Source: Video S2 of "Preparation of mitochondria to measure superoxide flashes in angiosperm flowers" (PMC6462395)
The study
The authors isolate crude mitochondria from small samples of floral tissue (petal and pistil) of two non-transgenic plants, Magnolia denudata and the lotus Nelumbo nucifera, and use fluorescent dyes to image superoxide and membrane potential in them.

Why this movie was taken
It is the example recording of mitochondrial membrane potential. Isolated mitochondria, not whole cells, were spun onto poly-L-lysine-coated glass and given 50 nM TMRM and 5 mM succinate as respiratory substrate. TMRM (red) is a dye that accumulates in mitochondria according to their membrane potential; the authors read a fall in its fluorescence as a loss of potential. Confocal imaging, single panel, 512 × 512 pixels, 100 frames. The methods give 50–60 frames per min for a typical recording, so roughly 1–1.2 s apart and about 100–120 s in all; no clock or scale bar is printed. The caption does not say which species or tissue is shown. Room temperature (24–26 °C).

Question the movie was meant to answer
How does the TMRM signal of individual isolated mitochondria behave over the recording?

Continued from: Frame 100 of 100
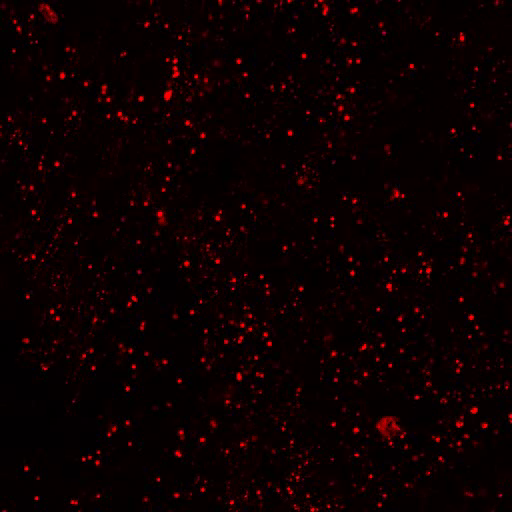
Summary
Isolated mitochondria oxidise succinate through complex II, and complexes III and IV pump protons that charge the inner membrane. TMRM accumulates according to that charge, while proton leak or channel opening opposes it. Over roughly 100–120 s most visible mitochondria were stained at any moment (about 70–75% of those traced at the start, 60–70% at the end), with no collective collapse. Beneath this steady average, individuals pulsed: of about 400 traced, roughly a third kept their dye throughout, about half lost it and regained it at the same place, and about a fifth did so more than once. Losses usually took two or three frames and recoveries about five, with a low state of some 15 frames (about 15–20 s), though some lasted more than 50. Cycling ran from the first seconds (frames 3–8) to the last (38–95 and 88–92).

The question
The movie answers it well for TMRM, less so for voltage. The signal of single mitochondria is not steady: it drops quickly, stays low for a variable time and climbs back more slowly, independently of neighbours. Losses in the same frame were no more common among nearby organelles than expected by chance. Of losses in the first 30 frames, about 60% reversed within 20 frames and 90% by the end. Right of centre, one mitochondrion fell at frame 25 and was back at 39; left of centre, another fell at 18, returned at 36 and dipped again at 88–92.

Focus, detachment and bleaching do not explain this in general. The field does not drift, organelles return to the same spot, the large stained body and the mitochondria that never switched change by about a tenth or less, and in the companion MitoSOX recording, nearly all bright mitochondria stay visible and none shows such a cycle. That recording uses a different dye, and its tissue is not known to match. Without an uncoupler or calibration, millivolts cannot be given, and slow dye movement may stretch both phases. Slightly more losses than gains in the second half suggest a mild net decline.

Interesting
1. *Pulsing without a cell.* These organelles repolarise repeatedly with no cytosol or network, so the machinery lies within each. Isolated heart mitochondria do the same, unsynchronised, up to about once a minute each, and in heart-derived cells cyclosporin A did not stop it (PMC8278022); here the rate is about 0.6–0.7 losses per mitochondrion per minute. Confidence in reversibility is high, but the channel is unknown. Test: cyclosporin A, calcium chelation, ADP, oligomycin, and a matrix pH sensor.

2. *Stable and labile mitochondria side by side.* Some never switch while others discharge four times, perhaps reflecting membrane integrity, respiratory capacity or isolation damage. I am confident of the contrast, but not of its cause. Test: longer recordings with outer-membrane integrity assays, comparing substrates.

3. *Fast loss, slow return.* The asymmetry fits a leak that opens suddenly and pumping that recharges gradually, but TMRM uptake could set the slower limb. Light may also contribute, since TMRM can generate ROS that opens pores in heart cells (PMC9146742), whereas dye and light dose did not change the rate in isolated heart mitochondria (PMC8278022). Test: vary light dose and TMRM concentration, image faster, and record superoxide together with TMRM to see whether flashes accompany the losses.

